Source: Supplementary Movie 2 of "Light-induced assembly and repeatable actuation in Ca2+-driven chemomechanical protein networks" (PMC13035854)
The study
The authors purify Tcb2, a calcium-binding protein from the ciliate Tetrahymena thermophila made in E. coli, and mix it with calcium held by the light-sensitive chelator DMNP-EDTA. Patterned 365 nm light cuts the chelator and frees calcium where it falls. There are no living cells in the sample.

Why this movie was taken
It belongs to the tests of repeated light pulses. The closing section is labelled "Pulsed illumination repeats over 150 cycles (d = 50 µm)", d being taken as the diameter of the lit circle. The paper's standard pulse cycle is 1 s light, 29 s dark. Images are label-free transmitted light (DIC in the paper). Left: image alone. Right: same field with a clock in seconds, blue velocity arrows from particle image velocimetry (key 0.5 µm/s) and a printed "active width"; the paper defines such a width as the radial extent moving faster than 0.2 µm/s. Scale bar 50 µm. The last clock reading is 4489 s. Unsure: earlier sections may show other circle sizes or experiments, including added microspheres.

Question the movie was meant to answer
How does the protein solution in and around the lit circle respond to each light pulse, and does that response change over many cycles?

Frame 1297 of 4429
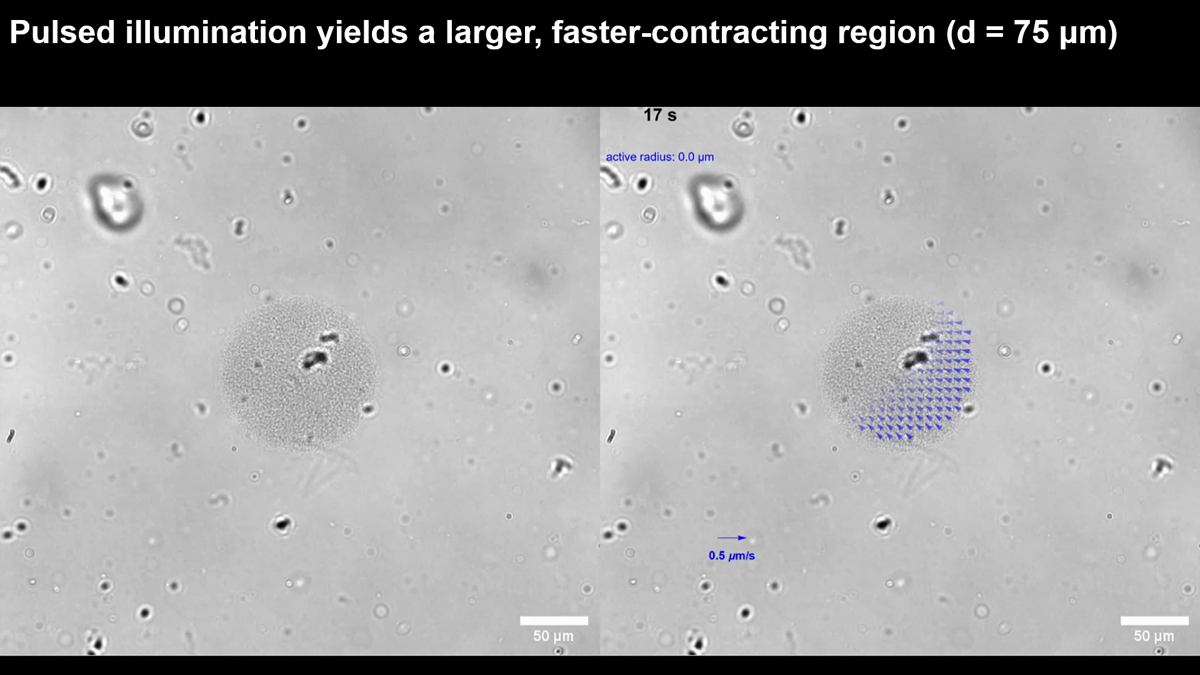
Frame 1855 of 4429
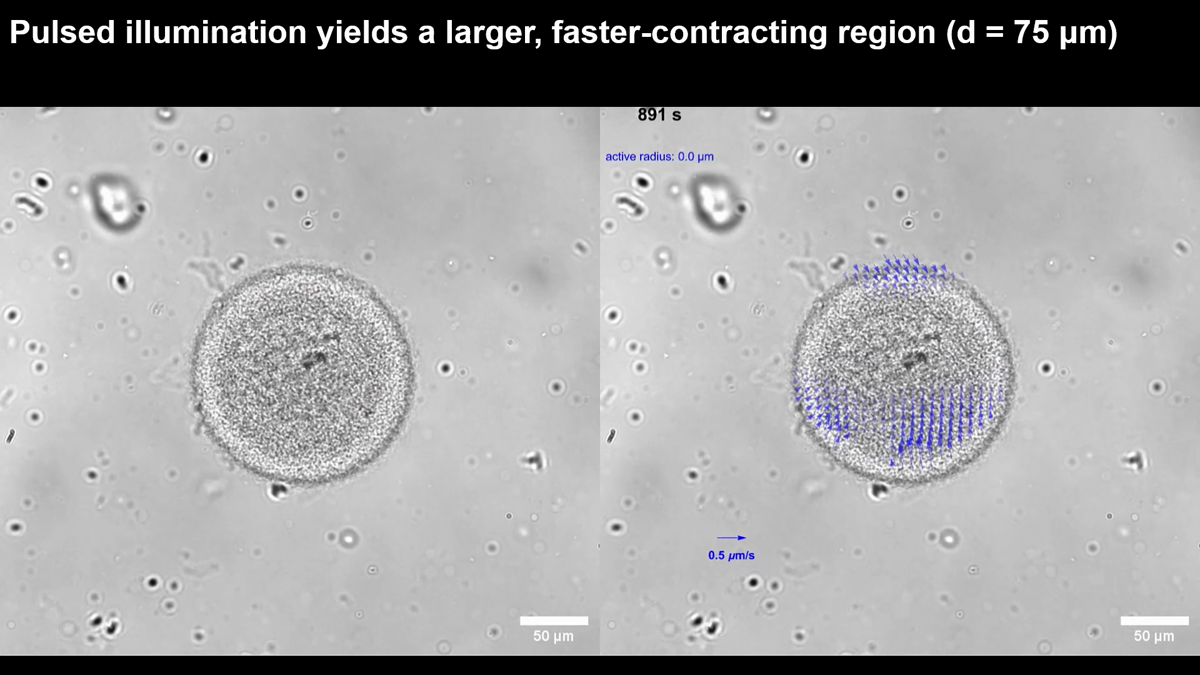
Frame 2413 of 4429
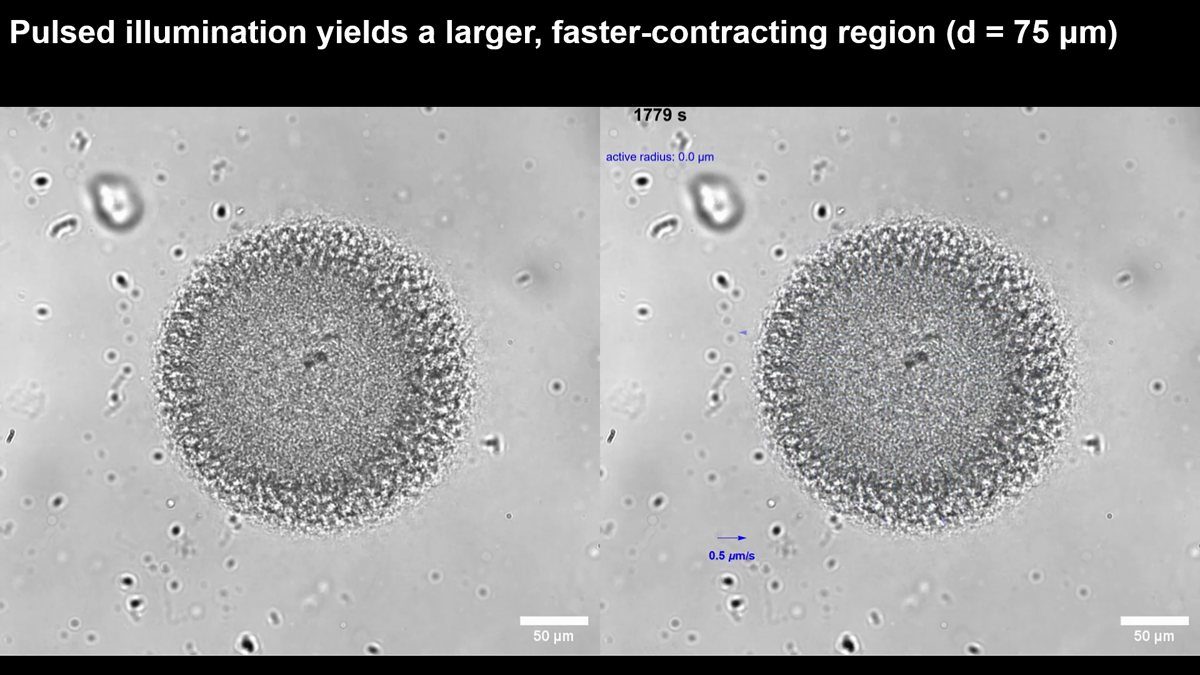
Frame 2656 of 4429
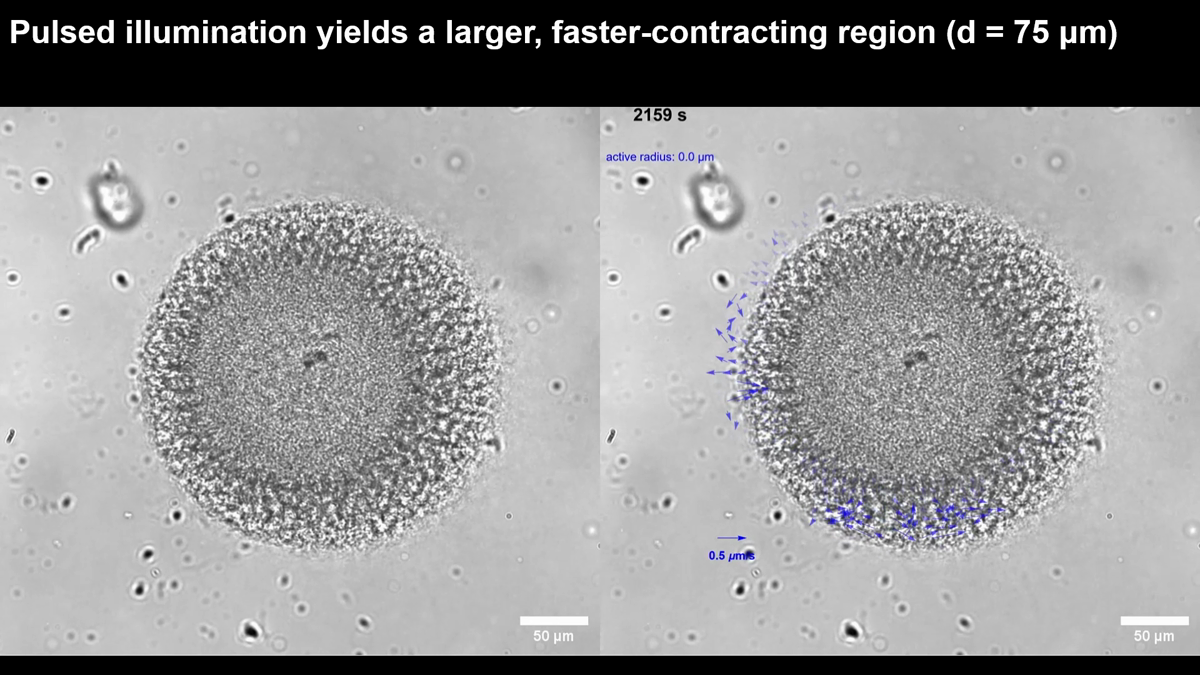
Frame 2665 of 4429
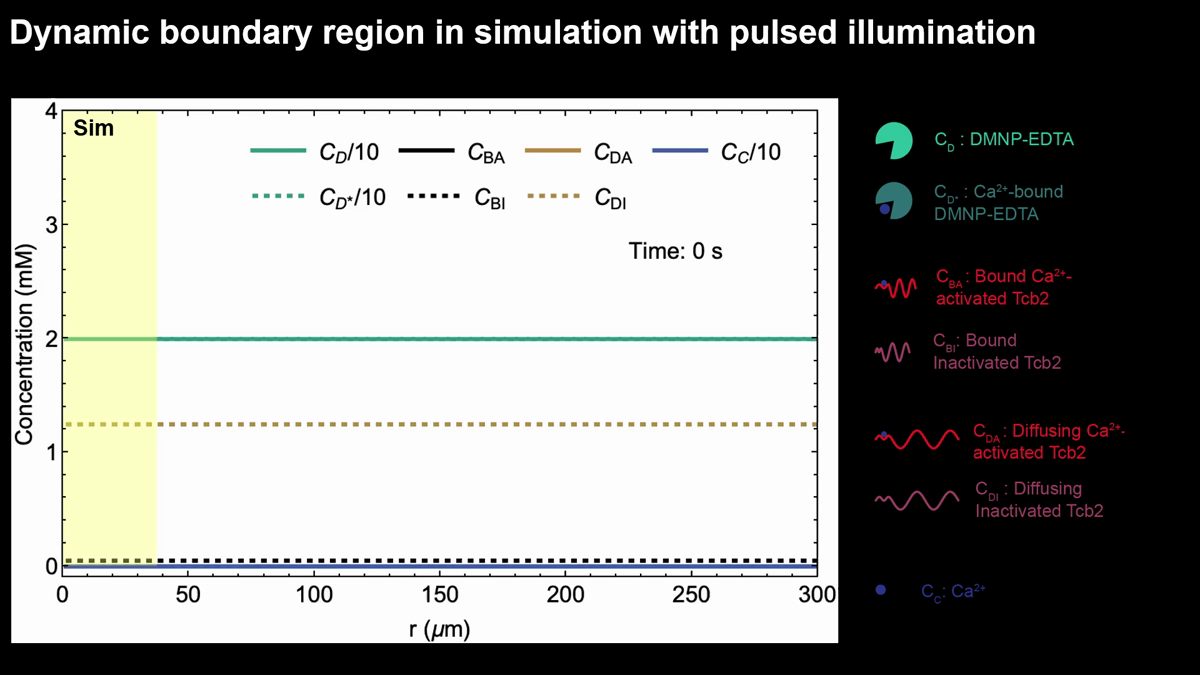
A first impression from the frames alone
The network front speeds up over cycles instead of slowing as a diffusive front would. Seen: the disc is about 165 µm wide at 891 s, 230 µm near 1780 s and 265 µm at 2159 s. That is roughly 0.07 and then 0.09 µm/s of diameter, and both exceed the rate between 295 and 891 s. Known: a front fed by diffusion from a fixed source normally slows, as it did here under continuous light. Inference: each pulse changes the medium for the next. Free chelator could be used up ahead of the front, existing network could ease further assembly, or inward flow could bring in Tcb2. The movie cannot separate these.

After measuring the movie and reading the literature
Pulsed protein network edge keeps advancing without slowing
In one run of about 72 light flashes, the edge of a calcium-fed protein network advanced at a nearly constant speed instead of slowing as a diffusion front would, as the authors already report for earlier cycles; the apparent late speed-up depends on how the edge is defined and is strongest on one side.

First, what is missing: no replicate of this run could be measured, and no measurement of free calcium, chelator or Tcb2 supply is possible here. Cause is therefore untested.

The movie section shows a Tcb2 network grown by 1 s flashes every 30 s. The first reader saw its edge speed up. I segmented the disc in 170 frames with five edge definitions against the printed clock.

What stands, in this one run, is that the edge does not slow overall. After 400 s a straight line beats square-root growth for five of five edge definitions. Under continuous light in the same file the outline does slow, gaining 33, 17 and 11 px. Two results cut against generality: between 400 and 1500 s the half-maximum edge does slow and fits diffusion as well as a line, and the 50 µm pulsed network plateaus.

Acceleration is fragile. No edge definition accelerates between 400 and 1500 s. Over the whole run curvature is positive at four of four fixed thresholds but shrinks as the edge is made stricter, and is not different from zero at half-maximum. At the loose edge 10 of 12 sectors are faster late; at the strict edge only 5 of 12, all to the right or upper right. The fastest growth at three of five definitions is early, at 200-500 s. The drawn light disc is 1.6 times too large for the scale bar, so absolute speeds are uncertain.

The authors already state that pulsed growth is approximately linear (Fig. S12) and plot what appears to be this run as a kymograph (Fig. S15). Their simulations tie growth to chelator loss. I re-ran their chemistry with one changed rate: a closed 400 µm disc accelerates and runs away, a 1000 µm disc slows in three of three cases. None reproduces the constant rate, so chelator use-up is plausible but not established.

The inward-flow idea gets indirect support. Specks around the network converge on it, 81% of 253 track segments. Speed hardly falls with distance, so recirculation through depth or phoresis would fit as well. The 50 µm run shows no convergence in 40 segments, and late outward drift in 11, but most specks there are stuck. Whether Tcb2 is carried along is unknown. The paper describes distant particles as pushed outward, so the convergence merits a check with replicates.

Verdict: non-slowing growth is real in this run and in the source paper; acceleration is weak, edge-dependent and partly one-sided; the movie cannot choose between the proposed causes.

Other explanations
1. Inward transport supplies Tcb2 or caged calcium (about 20%). For: specks outside the network converge on it from left, right, top and bottom. Of 253 track segments (not 253 separate specks; one speck can give several) 81% are inward, median 37 nm/s; among mobile ones 86-91% are inward in 4 of 4 time windows, median 36, 55, 62, 75 nm/s. Against: the speed barely falls from 80 to 260 µm, which planar incompressible inflow cannot give, so recirculation through depth or phoresis of the specks is as likely, and phoresis carries no Tcb2. The 50 µm run gives 40 segments, median 0.2 nm/s, 35% inward; late (3200-4500 s) 11 segments drift outward at 11 nm/s. That is a weak control: few, mostly stuck specks, different sample. Changing speck sets could also make the rise in speed. Tcb2 transport: untested.
2. Loose edge definition produces the late speed-up (about 60%). For: curvature falls steadily with stricter edge. Against: fringe width is steady at 3.6-4.6 µm from 1093 to 2044 s and whole-run curvature is still above zero at the strictest fixed threshold. The early shrinking of the fringe (9 to 4 µm) accounts for part of the low early rate at loose edges.
3. One-sided spread from slow drift, tilt or uneven supply (about 50% for the one-sided part). For: at the strict edge the faster sectors are all on the right or upper right. Mobile specks carry a net rightward 15-32 nm/s, but more segments lie on the left, which biases that number. Against: at the loose edge 10 of 12 sectors are faster.
4. Existing network seeds further binding (about 15%): no test.
5. Light or focus change (<10%): disc, cycle timing and grey level are constant, though rim texture coarsens after about 1100 s; focus itself was not measured.

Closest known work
PMC13035854 (opened; source, nearest): same system, protocol and, in Fig. S15, apparently this run; linear pulsed growth stated and plotted. Left as new: only the extension of the fit to 2160 s, the one-sidedness and the converging specks, each in one run. PMC12661445 (passages read): light-uncaged Tcb2 network radius after single pulses; supply limited by diffusion of caged chelator; no many-cycle growth in the passages read. PMC12919227 (abstract only): theory of constant-speed v √t fronts, for cells and nutrient. PMC10975955 and diffusiophoresis papers (abstracts only): leads for converging specks.

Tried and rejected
Single power law in absolute time (exponents 0.36-0.43): taken alone this looks like slowing faster than √t, against my reading; set aside because the lit disc gives a large starting radius, so offset fits were used. Simulation with kA,unbind = 0.5 as printed never formed network above 0.9 mM. Pulse-phase aliasing: residual by phase at most about 0.5 µm, too small to make the trend. Positive control for slowing: continuous-light outline in the same file, one run, radius 80, 113, 130, 141 px at equal 16-frame steps. The 1000 µm simulations slowed in 3 of 3 cases and the 400 µm one ran away, neither matching.

